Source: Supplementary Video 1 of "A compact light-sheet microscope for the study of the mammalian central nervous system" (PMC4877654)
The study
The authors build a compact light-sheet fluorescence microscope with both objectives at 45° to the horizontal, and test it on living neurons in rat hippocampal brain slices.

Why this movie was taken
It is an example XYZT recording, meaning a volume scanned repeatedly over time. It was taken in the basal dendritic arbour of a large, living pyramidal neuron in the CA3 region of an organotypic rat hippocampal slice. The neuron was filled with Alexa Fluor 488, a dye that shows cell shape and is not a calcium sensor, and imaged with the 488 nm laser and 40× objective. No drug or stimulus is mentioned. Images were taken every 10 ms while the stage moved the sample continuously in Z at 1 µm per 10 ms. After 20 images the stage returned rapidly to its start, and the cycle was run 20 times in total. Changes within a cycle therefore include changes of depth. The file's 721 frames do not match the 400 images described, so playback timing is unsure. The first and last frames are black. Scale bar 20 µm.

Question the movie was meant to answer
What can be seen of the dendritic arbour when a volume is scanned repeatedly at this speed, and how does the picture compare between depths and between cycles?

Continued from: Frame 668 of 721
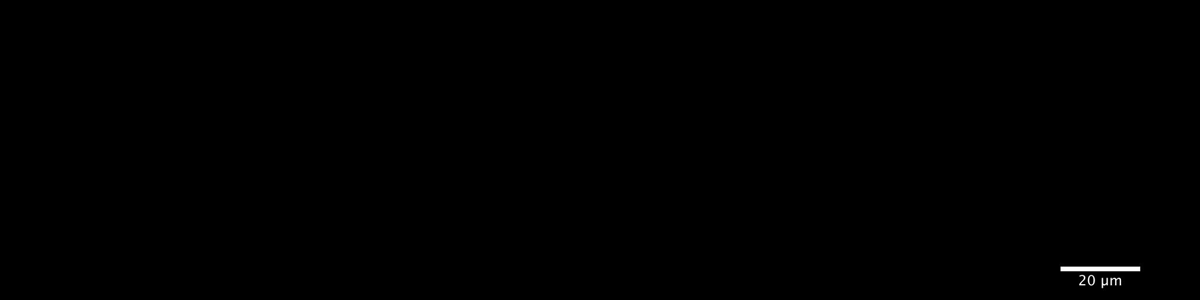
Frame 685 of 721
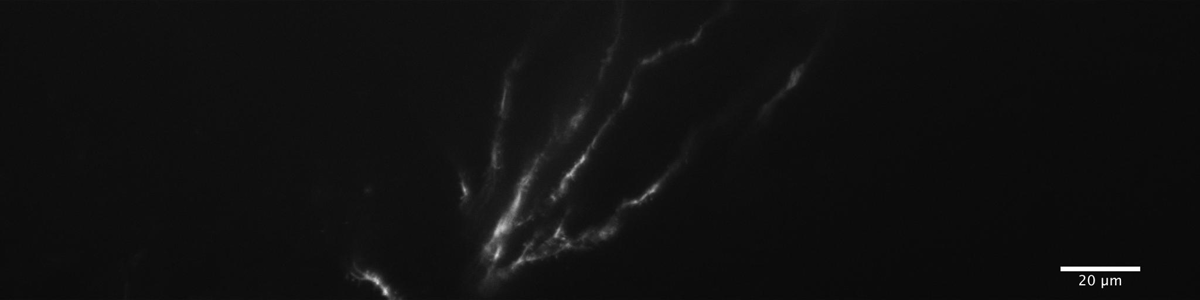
The neuron's basal arbour comes back for a seventh sweep, with the same fan of dendrites and the separate process still to the left. This is 180 frames, or five periods, after frame 505, so the sheet is probably at the second depth again and the branches have stayed put. There is still no clear beading.

Near the base, a process again splits into a short, bumpy arm and a longer strand leading toward the lower-right dendrite, supporting that dendrite's proposed route. The longer strand runs for roughly 13 µm, too far for a single spine, so it is probably dendritic; the short arm could be a branch leaving the sheet.

The thin process beside the bundle again points toward the abrupt end of the dendrite to its right, where a small bright piece now lies partly in line. That modestly revives their possible link, but the remaining gap leaves it unproven.

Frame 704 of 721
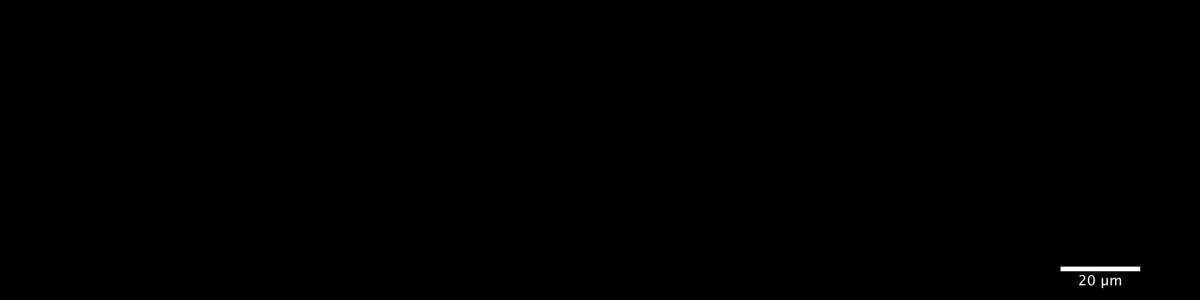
The neuron's basal arbour holds the same layout through a seventh sweep, then vanishes six 36-frame periods after the blank at 488, most likely as the stage returns. Counting from the start of the file, this was the 20th sweep, the number described, and it repeats the first, so the dendrites have come through the recording without obvious beading.

Early in the sweep, the far-right stretch again joins the lower-right dendrite, which can be followed down the longer strand to the base, confirming its probable route. The shorter arm of the basal split separates above it with depth and itself forks: one daughter curves back toward the bundle and appears to become the curved, spiny dendrite there, while the other runs outward as another long branch. The mesh is thus largely two dendrites and their spines lying close together near their origin.

Beside the bundle, the thin process again becomes a detached, spiny strand while the dendrite to its right fades outward, so their link looks unlikely. Unchanged branches over seconds cannot rule out slower spine remodelling or light damage.

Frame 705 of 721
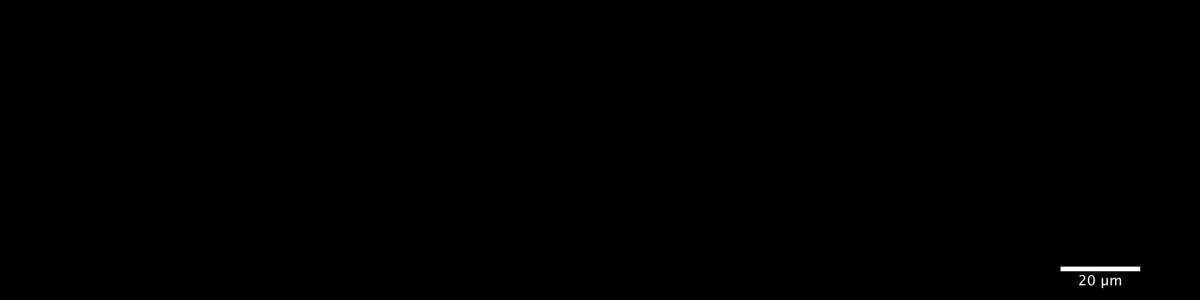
The neuron shows no readable change: its basal dendrites stay dark for a second frame, with neither dye nor tissue haze recovered by brightening. The frame falls two 36-frame periods after the dark frame 633, so it most likely belongs to the same stage return and says nothing about the cell's dye content, health or activity.

Unlike the earlier gaps, this one probably cannot be tested by the arbour's return. The next sweep would be due near frame 720, and the file is described as ending in black. That the dendrites persist here is therefore inferred from their repeated return before.

The sweep that has just ended can be set against the first. Nearly nine in ten spine-sized points coincide at both its start and its end, so the branches and most resolved spines kept their places across all 20 sweeps. Dye signal above background fell by only about 5–7%, probably from slight bleaching, with no sign of a leaking or swelling cell.

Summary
A CA3 pyramidal neuron collects excitatory input through spiny basal dendrites, largely from other CA3 cells (PMC3878388), and carries the resulting currents to its soma and axon. Alexa Fluor 488 reports dye-filled cell volume, not activity. Across frames 453–705, the arbour appeared in seven sweeps (about 468–487, 505–523, 540–559, 577–595, 613–631, 648–667 and 685–703), the last of 20 in the file, separated by darkness that was probably stage return. If each frame lasts 10 ms, these seven span about 2.4 s, though playback timing is unsure.

Early in each sweep, dendrites fanned from a convergence with a mesh near it. With depth, the broad process separated into spiny branches, and the process to the left gave way to a fork. These changes repeated in order about every 36 frames, and the view did not slide sideways, so they reflect the sheet passing through fixed, sloping dendrites rather than growth. The main branches and most resolved spines kept their places from the first sweep to the last, without obvious beading. That fits cytoskeletal support and shows no visible light damage, but seconds are too short to exclude slower change.

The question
The movie largely answers it. One 20 µm sweep shows the branch layout, forks and many probable spines, but no single depth shows them all. Frames 468 and 487 show how much depth changes the picture: the broad process becomes several branches, and between them the upper far-right stretch joins the lower-right dendrite into one long branch.

Between cycles, matching depths look alike: 468, 505, 540, 577, 613, 648 and 685 near the start, and 487, 559, 595 and 667 at the end. Sweeps differ in depth by up to about 1 µm, so the last images at 523, 631 and 703 differ slightly from these. At well-matched depths, about 75–90% of spine-sized points fall within 0.4 µm of the same place, compared with about a third for images 2 µm apart and about one in twenty by chance. Dye signal fell by about 5–7% over the 20 sweeps, probably slight bleaching. True junctions remain uncertain where branches overlap. Dark frames such as 453, 524, 596 and 705 say nothing about the cell.

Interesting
First, several spiny dendrites run close together in the basal bundle and may cross near the left fork. Many neuron types show self-avoidance between their own branches (PMC4548410), so close packing could mean that these sample overlapping axons, or that some belong to another cell. The closeness is fairly clear, but crossing and origin are uncertain. Finer Z-steps and tracing to the soma, or two-colour fills of neighbouring cells, would test this.

Second, the lower far-right dendrite appears distal end first, while most branches shift distally with depth, so it probably slopes opposite to its neighbours. This could spread input sites across different axon layers. I am fairly sure of the slope, because the view shows no common sideways drift, but not of its function. Reconstructing the arbour in 3D and mapping inputs by depth would test it.

Third, one dot beside the central dendrite returned to the same place in all 20 sweeps without a visible neck. It is probably a spine head on a thin neck; necks are typically 50–400 nm wide and are thought to help confine synaptic signals (PMC4255500). I am confident that it is a fixed structure, less so that it is a spine of this dendrite. Higher-resolution stacks could seek the neck, and glutamate uncaging with calcium imaging could test its function.

